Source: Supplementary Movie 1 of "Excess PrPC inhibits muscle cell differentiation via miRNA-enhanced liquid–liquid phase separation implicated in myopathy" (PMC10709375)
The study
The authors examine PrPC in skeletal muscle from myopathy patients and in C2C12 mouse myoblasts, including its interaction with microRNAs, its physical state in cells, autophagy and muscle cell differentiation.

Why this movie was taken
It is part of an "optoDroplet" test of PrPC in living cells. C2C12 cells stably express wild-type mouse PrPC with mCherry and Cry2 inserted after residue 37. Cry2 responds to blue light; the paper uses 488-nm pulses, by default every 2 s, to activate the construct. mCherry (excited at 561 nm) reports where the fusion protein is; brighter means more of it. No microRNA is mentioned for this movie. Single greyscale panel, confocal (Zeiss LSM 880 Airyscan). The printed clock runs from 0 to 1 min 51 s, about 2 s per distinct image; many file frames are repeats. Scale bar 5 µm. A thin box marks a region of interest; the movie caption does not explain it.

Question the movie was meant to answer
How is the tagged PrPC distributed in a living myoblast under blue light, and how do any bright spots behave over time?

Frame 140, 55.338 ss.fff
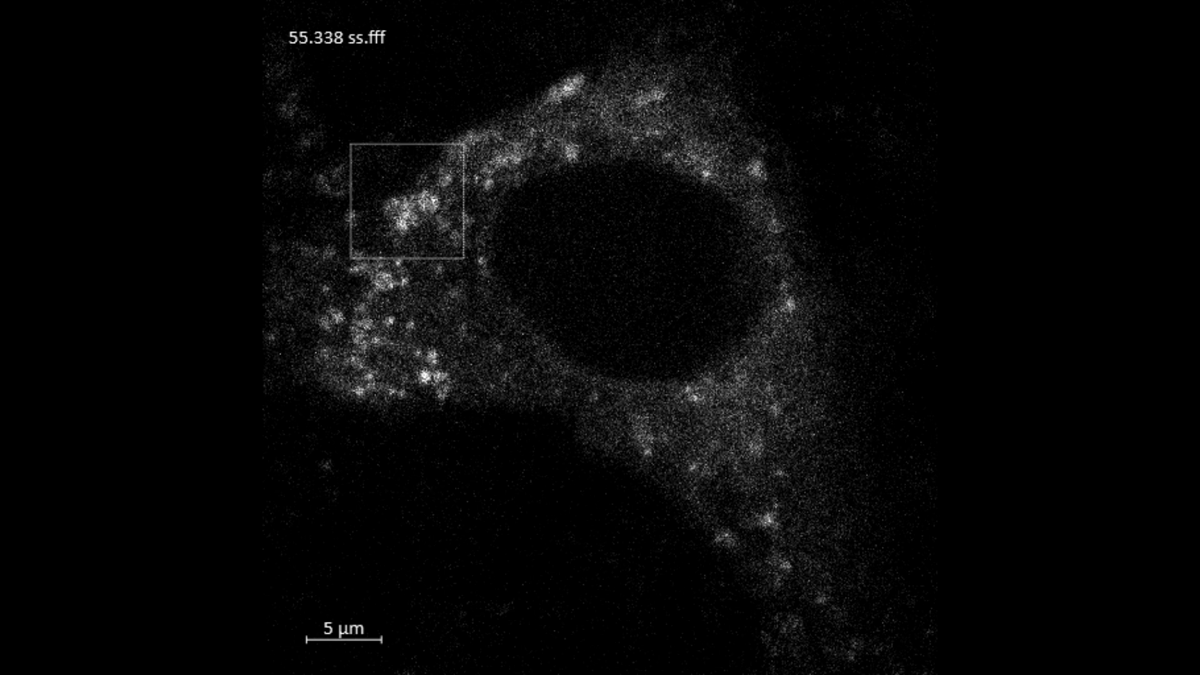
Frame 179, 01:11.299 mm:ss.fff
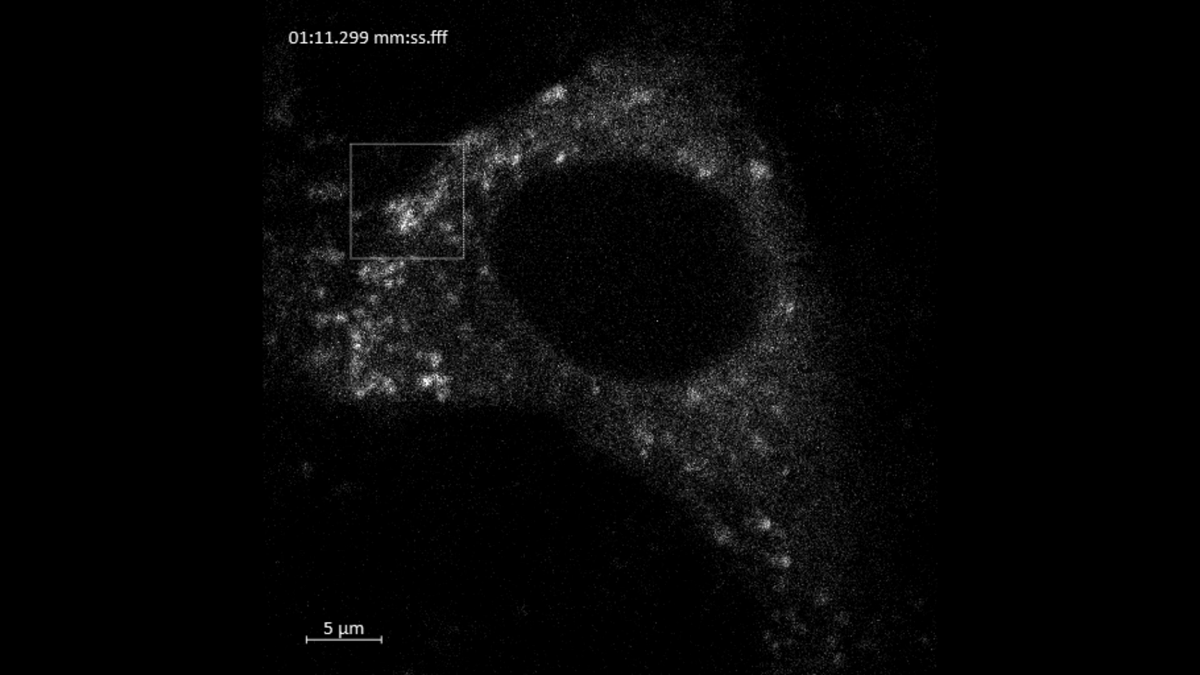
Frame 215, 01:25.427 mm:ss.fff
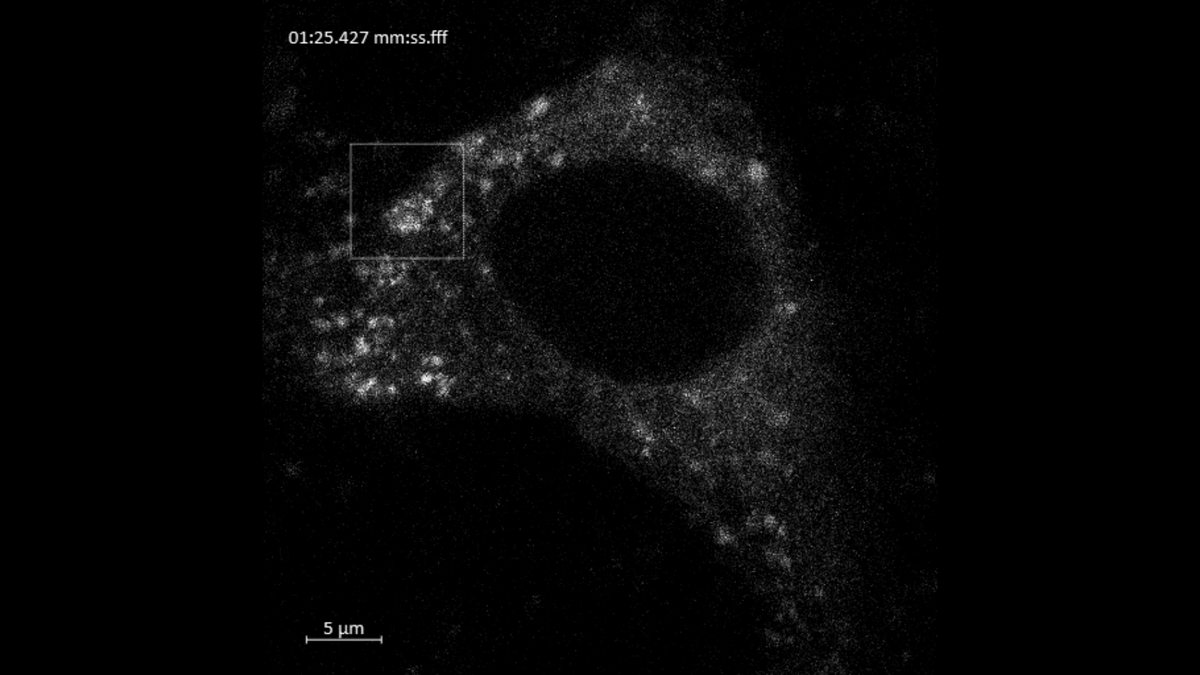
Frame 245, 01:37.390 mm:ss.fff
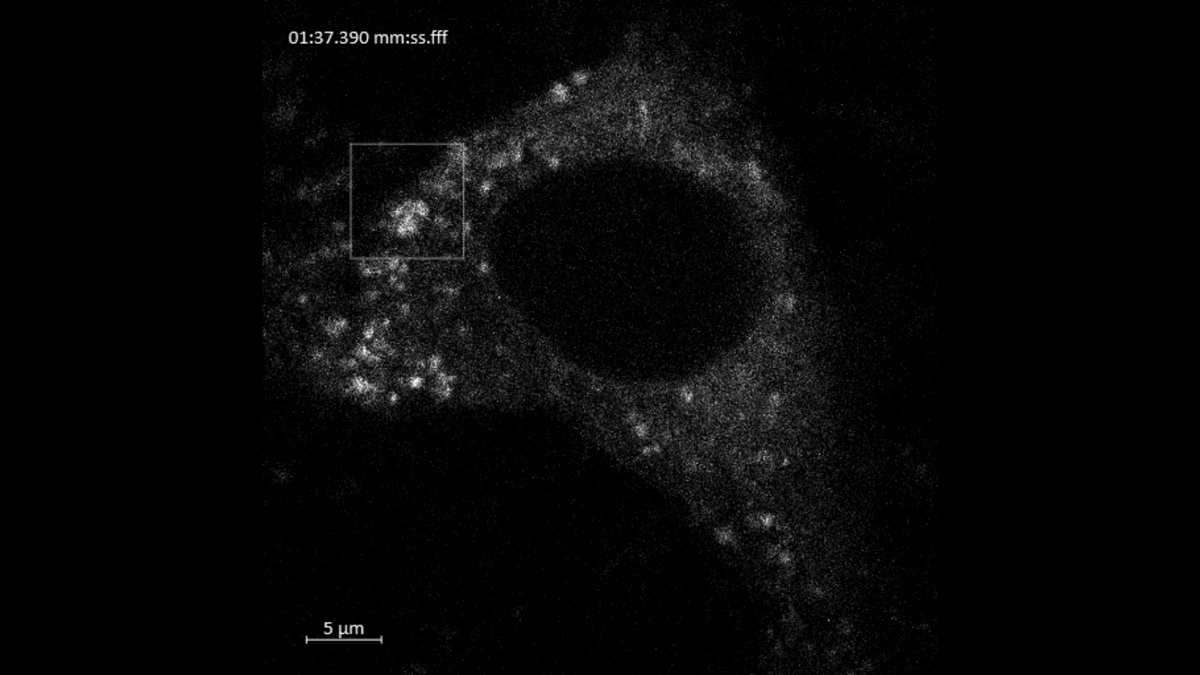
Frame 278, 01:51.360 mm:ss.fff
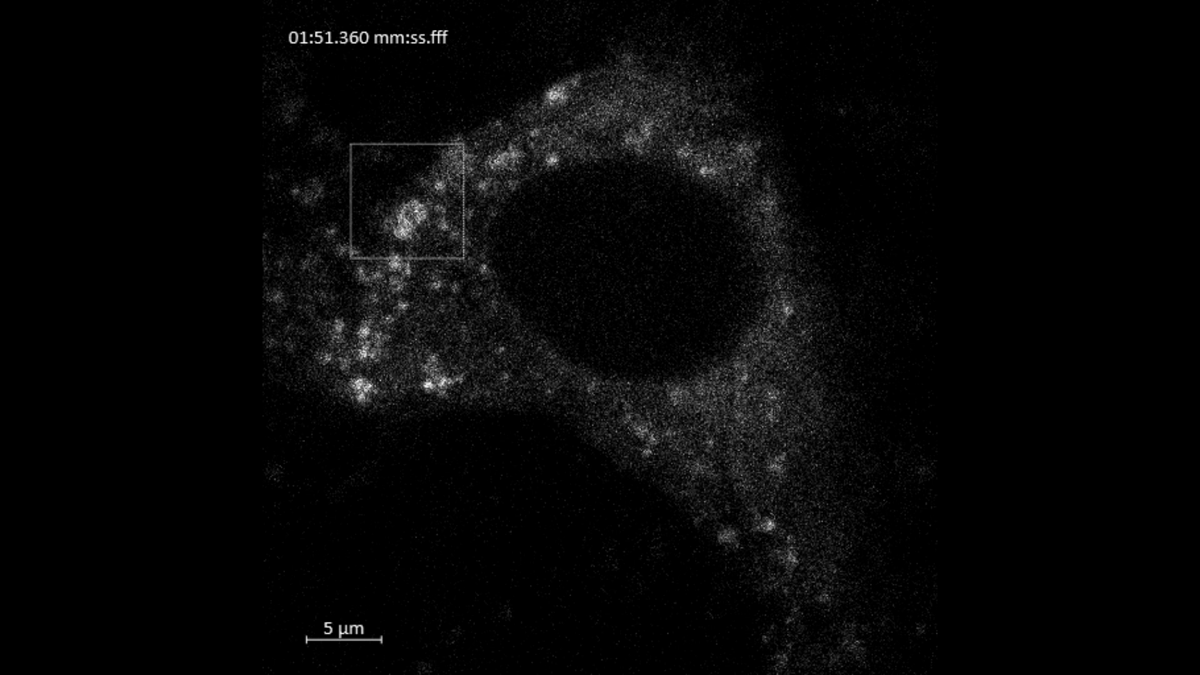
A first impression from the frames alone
Two PrPC clusters join after repeated failed contacts, then compact over tens of seconds without losing their lobes. Frames: the clusters touch early, separate, touch at 41 to 43 s, part by 49 s, join by 55 s, spread along the edge until about 71 s, then tighten to about 3 by 2 µm with lobes still visible at 111 s. Inference: reversible contact followed by lasting contact suggests a barrier to joining, such as a membrane, an adhesive skin or a tether. The spread-then-contract sequence is not simple relaxation of a low-viscosity droplet. It could be a viscous or gel-like condensate, or vesicles pulled together on a track.

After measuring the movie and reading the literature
Prion protein clusters separate, regroup, but stay lumpy
In one muscle precursor cell, two clumps of light-responsive prion protein start out joined, drift apart and come together again over two minutes without blending into a smooth round drop, so this single event does not show clear droplet fusion.

What decides the matter was not imaged: there is no membrane marker, z-stack or half-bleach for this event. It is also one event in one cell.

The boxed group is what the authors present as droplet fusion. The movie has 57 distinct images about 2 s apart. Drift is under 0.3 µm, bleaching about 6%, saturation negligible. I followed the two brightest lobes and measured the bridge between them relative to the dimmer lobe.

At 0-8 s they are already joined: 1.24 µm apart, bridge 0.80. They part from about 12 s and are apart at 30-49 s (2.1 µm, 0.38). They rejoin by 55 s (0.57), lie stretched along the edge with a third spot at 57-67 s, and tighten between 83 and 101 s (radius of gyration 1.26 to 0.94 µm). At 96-112 s separation and bridge (1.27 µm, 0.74) are near their starting values, and the body is loosening again at the end (1.11 µm). The touch at 41-43 s is threshold flicker (0.40 against 0.38±0.03). So there is one cycle, not repeated failed contacts.

The final body does not become a drop. Its aspect ratio is 1.5-1.7 and its interior varies by 15-22%, against 5% for a uniform disc with the movie's noise. Peak counting could not tell the two apart. Local signal varied (116-149), so movement in depth remains possible.

Joining and parting is common here: 53 of 229 neighbouring pairs change state and 15 complete a cycle, against none of 125 in a static picture with similar noise. Two other PrP movies give 13 of 134 and 21 of 118, with 3 full cycles together, at slower sampling. Pairs share spots, and independent crowded movers could produce this, so it shows movement rather than attraction. The mCherry control has no spots.

The source says two condensates gradually fused. Fig. 8e carries one arrow at 0 s, two at 25 and 50 s, one at 75 and 100 s: the split is drawn, not discussed. In-cell FRAP is only 24.8% in 125 s, against 82.5% in 30 s in the test tube.

The likeliest reading, an inference, is PrP-loaded carriers gathering and dispersing: PrP travels through endosomes, and repeated endosome contacts are known. Sticky condensates are the main rival, kept open by hexanediol sensitivity. What is shown is narrower: this event does not demonstrate liquid coalescence.

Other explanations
1. Sticky or gel-like PrP-Cry2 condensates with arrested coalescence (about 20%). For: no rounding, low FRAP recovery, hexanediol effect. Against: easy parting within about 10 s of being joined, several sub-spots. Not tested: exchange between lobes.
2. Folds of one continuous or tubular organelle, or spots at different depths moving through a single plane (about 12%). For: single plane; local signal varies from 116 to 149; elongated form at 57-67 s. Against: nuclear area and drift stable. Not testable without a z-stack.
3. Low-viscosity droplets fusing, as the authors state (about 6%). For: bridge rises from 0.38 to 0.74 and area falls. Against: the bodies start joined, split, stay uneven (CV 0.15-0.22 against 0.05), aspect ratio 1.4-1.7, and loosen again at the end.
4. Noise, focus or display artefact (about 2%). Against: static null 0/125, bleaching 6%, negligible saturation.
The first reader's 'barrier to joining' rested on repeated failed contacts; only one parting and one rejoining are measurable, so it is not supported. 'Not simple relaxation of a low-viscosity droplet' survives.

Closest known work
Nearest: PMC10709375 (source, opened): the same event, called fusion. Left as new: measured return to the starting separation and bridge, and lack of rounding.
Nearest outside: PMC9359993 (opened, passages): kiss-and-run of Rab5/Rab11 vesicles on sorting endosomes with repeated contacts. Same: contact, parting, contact again over seconds. Differs: worm and HeLa cells, identified vesicles, no PrP.
- PMC8186482 (opened, passages): tethered and 'hourglass' late endocytic organelles. Same: lobed joined bodies. Differs: mainly EM, no PrP or Cry2.
- PMC9763335 (opened, passages): light-driven Cry2 clusters synaptic vesicles. Differs: neurons; Cry2 must face the cytosol, which a luminal PrP-Cry2 would not (inference).
- PMC4379730 (opened, passages): PrP traffic through endosomes and multivesicular bodies. Differs: no light or fusion dynamics.
- PMC12905493 (opened; search words matched only the reference list): review of PrP phase separation at membranes.
- PMC11788481 (not opened, abstract opening only): simulated arrested coalescence.
- PMC8254114 (not opened, abstract opening only): PrP N-terminus phase separates.

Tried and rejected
Second contact at 41-43 s: bridge 0.40 against 0.38±0.03; connection at threshold 60 is flicker. Peak counting as proof of lobes: noisy disc gives 3.7±1.2, dropped for interior CV. Drift, bleaching, saturation, repeated frames: too small. Noise as source of switching: static null 0/125; a null with independently moving spots was not run, so attraction between spots is not shown. First pair analysis failed on the other movies through a scale-bar script error and was rerun with a scale estimated by eye from the bar. Rates cannot be compared strictly between movies: the others have 28-29 images every 4-5 s, bleach more in one case (17.1 to 13.6), and are captioned WT PrPC-mCherry. A constant-intensity argument in my first draft was too strong (real range 116-149) and is withdrawn.

